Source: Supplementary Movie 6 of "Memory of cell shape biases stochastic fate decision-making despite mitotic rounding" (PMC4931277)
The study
The authors film V2 neural progenitor cells in the developing nervous system of live zebrafish embryos. Each V2 cell divides into one V2a and one V2b daughter. They ask whether the progenitor's shape is related to daughter fate and to the position of the Notch ligand DeltaC, using imaging, laser shape manipulation and simulation.

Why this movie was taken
It is a shape-manipulation test on a single V2 cell. The embryo carries vsx1:GFP (green, marks V2 cells) and a BAC expressing DeltaC::mCherry fusion protein (taken to be the red signal; the caption does not name the colours). A near-infrared femtosecond laser (720 nm, 50 ms) is aimed at the cell's spiky end, with energy tuned to alter shape without killing it. The old spiky, or (+), end is on the left. The whiteout marks the irradiation; afterwards images are 1 min apart. Single panel; no printed clock or scale bar. Many of the file's frames are repeats.

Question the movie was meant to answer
Does the distribution of DeltaC::mCherry in a V2 cell depend on the cell's shape, and what happens to each after irradiation?

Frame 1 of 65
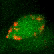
The V2 progenitor here is preparing for a division that will give one V2a and one V2b neuron, and before irradiation both its shape and its Notch ligand are polarised. In zebrafish, sister V2 cells are known to take different fates through Notch signalling: the daughter presenting more Delta activates Notch in its sibling, which becomes V2b, while the signalling cell becomes V2a. A ligand bias inherited from the mother could tip that contest.

GFP from the vsx1 reporter fills the cell body and reveals its outline, tapering to a point at the (+) end and rounded at the other. DeltaC::mCherry sits in discrete clusters, mostly along the cell's edge. The strongest lie at the pointed tip and along its two flanks, with one weaker cluster further inside; the blunt end also carries ligand, but in dimmer patches, so the bias is partial. These clusters probably combine ligand at the membrane with ligand in vesicles just beneath it, which this resolution cannot separate.

A static match between spike and ligand does not show which depends on which. Shape might concentrate DeltaC, or a shared polarity cue might set both. Disturbing the spike with the laser tests whether the ligand pattern follows.

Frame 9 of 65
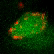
The V2 cell has lost its spike but survived. The movie blanks to white just before this view, so this is the first image after irradiation: the narrow (+) tip is gone, leaving a blunter end, while GFP still fills the cell body, so the membrane has not ruptured lastingly. The laser probably broke the tip's cortex or its attachment to neighbours, letting cortical tension pull it in.

DeltaC has already lost much of its bias. The blunt half held only a little over a quarter of the clustered ligand before irradiation and now holds nearly half. The cluster at the very tip is no longer visible; it may have been pulled back, bleached or destroyed, or moved out of focus. Strong clusters still flank the old (+) end, so losing the point has not cleared ligand from there. The opposite end has become more angular, and DeltaC lines more of its edge as an almost continuous, though dimmer, band. Destroying signal at the tip cannot by itself explain that gain. Early recruitment to a reshaped cortex could, but so could a small focal shift. A DeltaC-channel body without GFP has also appeared outside the cell, perhaps laser debris or a neighbour's ligand, so the two views may not show exactly the same plane. Ligand transfer from the old tip is not shown.

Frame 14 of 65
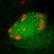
The V2 cell is redistributing its DeltaC while holding its new blunt shape. On one flank of the old (+) end, the strong cluster has faded to a thin trace, and a larger patch now sits farther back, at the cell's shoulder. Ligand at the blunted tip is also weaker, though the opposite flank keeps a strong cluster. At the far end, the dim band has gathered into fewer, denser patches along the end and its corner, while the adjoining edge has lost most of its signal.

This probably reflects clusters sliding with the cortex, merging, or cycling through endosomes. New synthesis is unlikely, because mCherry typically needs many minutes to mature and images are 1 min apart. The shoulder patch could be the flank cluster displaced, or weaker clusters nearby that coalesced; a focal shift could also contribute. The (+) bias looks weaker, but has not reversed.

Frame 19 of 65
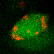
The V2 cell keeps remodelling after losing its spike, and its DeltaC is still mobile without moving steadily from one end to the other. The old (+) end has drawn in a little further and stays blunt, while the far end now extends slightly outward as a broad, angular face. The cortex or neighbouring cells are probably still rebalancing tension, though tissue drift may contribute to the shift, since the cell has not become longer.

DeltaC has left part of the shoulder patch, and a strong cluster is back on that flank near the old tip, probably ligand pulled inward with the retracting edge. This weakens my earlier idea of lasting displacement to the shoulder. The opposite flank keeps its cluster. At the far end, separate patches have become a longer, brighter band, and a compact spot has appeared on the adjoining edge; cortical flow, vesicle traffic or a focal change could explain both. Both ends have brightened, the old one at least as much, so the far half still holds just under half of the ligand. The bias has not moved further toward the far end.

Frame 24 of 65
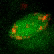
The V2 cell is now changing shape at the end that was not irradiated: the far end has narrowed and reaches further outward, while the old (+) end is flat and broad. The flank carrying the shoulder patch has drawn inward, so the cell looks longer and slimmer, and for the first time the far end is the narrower of the two. Having lost its spike, the cell may be building a new narrow end through cortical contraction along its flanks, or neighbours may be squeezing it; tilt or drift could add to the effect.

DeltaC is rearranging but not following the new taper. The far-end band has broken into a strong cluster at the leading corner and a second on the adjoining flank, joined by a faint trace along the edge. At the old (+) end, one cluster stays strong nearer the tip, but the other has dimmed and spread into small spots along its flank. The shoulder patch is gone, though whether its ligand moved, was internalised or left focus is unclear. Signal has fallen at both ends, so the far half still carries slightly less than half or about half of the ligand: the shape has begun to turn round while the bias has not.

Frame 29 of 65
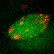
The V2 cell has filled out again rather than continuing to slim: both flanks bow outward around its middle, giving a fuller, almost oval outline, and the old (+) end is rounder without rebuilding a spike. The inward flank I described last time was therefore transient, probably a brief cortical contraction or squeeze from neighbours that has relaxed. The cell keeps the length it had gained, however, and the far end remains somewhat narrower than the old one.

DeltaC has spread across the far end, where the separate corner and flank clusters have given way to a broad, patchy band running down its face, with a bright spot beside the corner. The old (+) end keeps two clusters: one has dimmed, while the other has become more compact and brighter. The far end's ligand is more widely spread but not more abundant relative to the old end, which still matches or slightly exceeds it. This is dispersal within the far end rather than a further shift between ends.

A compact spot has also appeared just inside one flank, perhaps an endosome carrying internalised DeltaC, although a vesicle entering focus would look the same.

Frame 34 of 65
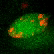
The V2 cell is gathering its DeltaC into denser accumulations at both ends within a single 1-min step, most strikingly at the far end. The broad, patchy band there has condensed into two strong clusters, one by the corner and a larger one just inside the end face, while the lower part of the face has lost most of its signal. Cortical flow or vesicles converging beneath the membrane could cluster ligand this fast.

Clustering is not the whole story, because total DeltaC signal has also risen, by about 15–30%. The old (+) end is not emptying in exchange: it has rounded, and its two clusters are now joined by a nearly continuous arc of ligand. Simple transfer between ends therefore looks less likely. New synthesis is probably too slow for so sudden a rise; ligand entering this plane from other depths, by traffic or a focal change, would brighten both ends. The two halves now carry almost equal amounts, so the bias is shared.

GFP reaches faintly beyond the far corner, perhaps a thin new protrusion. The compact spot inside the flank is gone and another lies nearer the far end; whether they are the same vesicle is unknown.

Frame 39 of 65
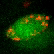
The V2 cell is dispersing the DeltaC it had just gathered at its far end, so that condensation was a passing state rather than a stable new pole. The two dense clusters have given way to smaller ones strung along the adjoining flank, at the corner and down the end face. They probably broke up as cortex and vesicles moved, within about one 1-min step, though a focal shift could also change which clusters are visible.

The old (+) end has lost its continuous arc: one flank keeps a compact cluster pressed against the edge, while ligand near the tip is dimmer and more scattered. DeltaC now occupies more of the far half, but in smaller pieces, so the bias leans that way without becoming a clean reversal.

The cell has lengthened slightly and its far end is more pointed. A bright DeltaC cluster sits at that corner, where GFP had faintly extended. Ligand and a new narrow end thus coincide here, but which leads is unresolved.

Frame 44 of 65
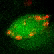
The V2 cell is drawing its DeltaC together again around the sharpening far corner, so the dispersal I described last time was also brief. In what is probably a single 1-min step, the separate clusters along the adjoining flank have become a nearly continuous band reaching the corner, and the pair on the end face has merged into one patch, while ligand farther down that face has faded. Clusters probably slid or fused along the cortex, though a focal shift could contribute. The corner itself has kept its strong cluster as the cell narrows there, making this the steadier association between ligand and shape.

The old (+) end has not surrendered its share. It tapers slightly again, without a clear spike, and its scattered ligand has condensed into a compact cluster at the tip, while the flank cluster persists. A weak mid-flank patch has also brightened beside a dimmer GFP-positive neighbour. The bias favours the far end, but DeltaC is still divided between both.

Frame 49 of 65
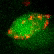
The V2 cell is developing a clearer narrow end opposite its lost spike. The flank facing the dimmer GFP-positive neighbour now slants inward toward the far corner, while the old (+) tip has drawn in slightly and become blunter.

GFP has been growing brighter on the old (+) side for several minutes while the far region has changed little, and the two now meet at a visible boundary. The bright part is probably the nucleus, since free GFP often enriches there and DeltaC clusters are largely absent from it; the narrowing end would then be mostly cytoplasm. A thicker cell body on that side, or a slow focal shift, could give the same contrast.

Many faint DeltaC puncta now lie in that cytoplasm, perhaps endosomes or secretory vesicles, so ligand there is not confined to the edge. The flank band has split into two clusters and the end-face patch has stretched into a strip. The corner cluster has dimmed, so its link with the point is less steady than I suggested. Ligand persists along the old (+) end's flank, so the far half holds only a little over half of it and the far-end bias remains incomplete.

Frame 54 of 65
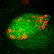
The V2 cell is concentrating DeltaC inside its new narrow end, but it gains at least as much at the old one, so the lean toward the far end has disappeared. In this 1-min step, the two flank clusters have become a band reaching the corner, the end-face strip has thickened and brightened, and the corner cluster has strengthened again. The faint cytoplasmic puncta have drawn away from the middle of the cell and now lie in the wedge between flank and end face. Vesicles carried toward the narrowing end and joining ligand at its edge would explain this, though a focal shift could contribute. GFP extends slightly past the corner cluster, so the cell's point lies just beyond the ligand.

The old (+) end has brightened too: DeltaC fills its blunt tip and two flank clusters, with weaker spots further inside. The two halves now carry almost equal ligand, where the far half held slightly more a minute ago. A narrow end can therefore fill with DeltaC without the cell as a whole becoming biased toward it.

The brighter GFP on the old side persists, with contrast as strong as before, which is still compatible with a nucleus lying there.

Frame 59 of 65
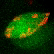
The V2 cell has now built a pointed end opposite its lost spike, so its shape has effectively turned around while the old (+) end stays blunt. In what is probably one 1-min step, the end face has swung into line with the flank beside the dimmer neighbour, and the far corner has become a sharp tip. Cortical contraction along that side, or pressure from the neighbour, could do this; tilt could exaggerate it.

DeltaC lines the new spike: the end-face strip now forms a slanting band up to the point, and the tip itself carries ligand. The cytoplasmic puncta in the wedge have mostly gone, perhaps joining this edge or leaving focus, so the internal enrichment I described last time was brief. The opposite flank's band has condensed into one patch farther back.

Ligand has also spread along the neighbour-facing flank toward mid-cell, and clusters persist at the old tip. Shape has reversed more clearly than DeltaC, which remains shared.

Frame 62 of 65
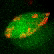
The V2 cell shows no new behaviour here: its outline and every DeltaC cluster match the previous view down to the fine grain, so this is almost certainly the same time point repeated. The match therefore cannot tell us whether the new spike or its ligand is stable, and the earlier 1-min steps suggest the clusters would have moved had time passed.

The state it holds is still informative. A dense strip of DeltaC lines the face leading to the new point, yet the blunt half, including the neighbour-facing flank, carries as much ligand in total. Before irradiation that same half, then spiky, held roughly two-thirds or more. The shape has turned round, whereas the ligand bias has been lost rather than reversed. That fits ligand position depending in part on the original spike, or on a cue the spike shared, but not a simple rule that DeltaC gathers wherever the cell is narrowest. One irradiated cell cannot exclude laser damage resetting a polarity cue that moves both, and with no division seen, any effect on V2a and V2b fate remains untested here.

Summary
The V2 progenitor begins with a polarised shape and a DeltaC bias: clusters are strongest at its (+) spike and along the adjoining flanks, and the blunt half holds only a little over a quarter of the clustered ligand (frame 1). In zebrafish, Notch signalling promotes V2b over V2a fate after the progenitor's final division (PMC7279403), so inherited ligand could matter.

By frame 9, the first image after the whiteout, the irradiated cell has lost the spike but keeps its GFP and cell body. Each later image is held for five frames, so frame 59 is 10 min after frame 9. The DeltaC bias is largely gone at once, with nearly half the ligand now in the far half. The far end first becomes the narrower one at frame 24 (3 min), when the cell slims; the cell then refills by frame 29 (4 min) but keeps its added length. Ligand condenses at both ends at frame 34 (5 min). The far half holds a modest majority, about 55–60%, only at frames 39–49 (6–8 min). At frame 59 (10 min) the far end is a sharp point lined with DeltaC, yet the two halves again carry about equal ligand. Cortical flow and vesicle traffic probably move it. The old end keeps DeltaC throughout. No mitotic rounding or division is seen.

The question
The movie answers this partly. After irradiation the cell's shape effectively reverses: frame 1 shows the original spike, frame 9 its loss, and frames 24–62 the emergence of a new narrow end, sharpest at frame 59. DeltaC changes along with the loss of the spike, from strongly biased to roughly even, which is consistent with its distribution depending on shape.

It does not follow the shape all the way. The bias is lost rather than reversed: the far-end majority is small and brief, comes before the sharpest point, and has gone when that point forms. Total DeltaC signal also rises by half or more from frame 9 to frame 59, at both ends, and a GFP-negative body appears outside the cell after irradiation. Changes in focal plane, ligand supply or laser damage to a shared polarity cue therefore remain possible in this single cell. In an unirradiated V2 cell filmed for the same study, the share of clustered ligand in the spiky half varied by up to a fifth of the total between 1-min images, about as much as the change across irradiation here, although it stayed on the old-spike side through rounding.

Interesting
First, DeltaC clusters gather and disperse between consecutive time points (frames 34–44), so any bias may be a fluctuating average. I am fairly confident, because clusters also regroup minute by minute in the unirradiated cell, though focal changes could add to it. Fast volumetric imaging, with endocytosis blocked or an endosome marker added, would separate vesicle traffic from movement along the membrane.

Second, the new point forms as the flank beside the dimmer GFP-positive neighbour straightens, and DeltaC lines that contact (frames 59–62). The neighbour may press on the cell, or stabilise ligand through Notch binding. My confidence is low. Ablating the neighbour, or imaging Notch and a membrane marker together, would test this.

Third, GFP brightens steadily on the old side (frames 34–59) while the new narrow end stays dim, probably because the nucleus lies toward the old end. The nucleus might exclude vesicles there and leave cytoplasm for traffic in the narrowing end. In zebrafish forebrain progenitors, Notch-ligand endosomes are polarised with help from Par-3 and dynein (PMC12663461), so a similar pathway could act here. My confidence is low, because a thicker cell body or slow focal drift would give the same contrast. A nuclear marker and a centrosome marker, filmed through the next division, would test it.

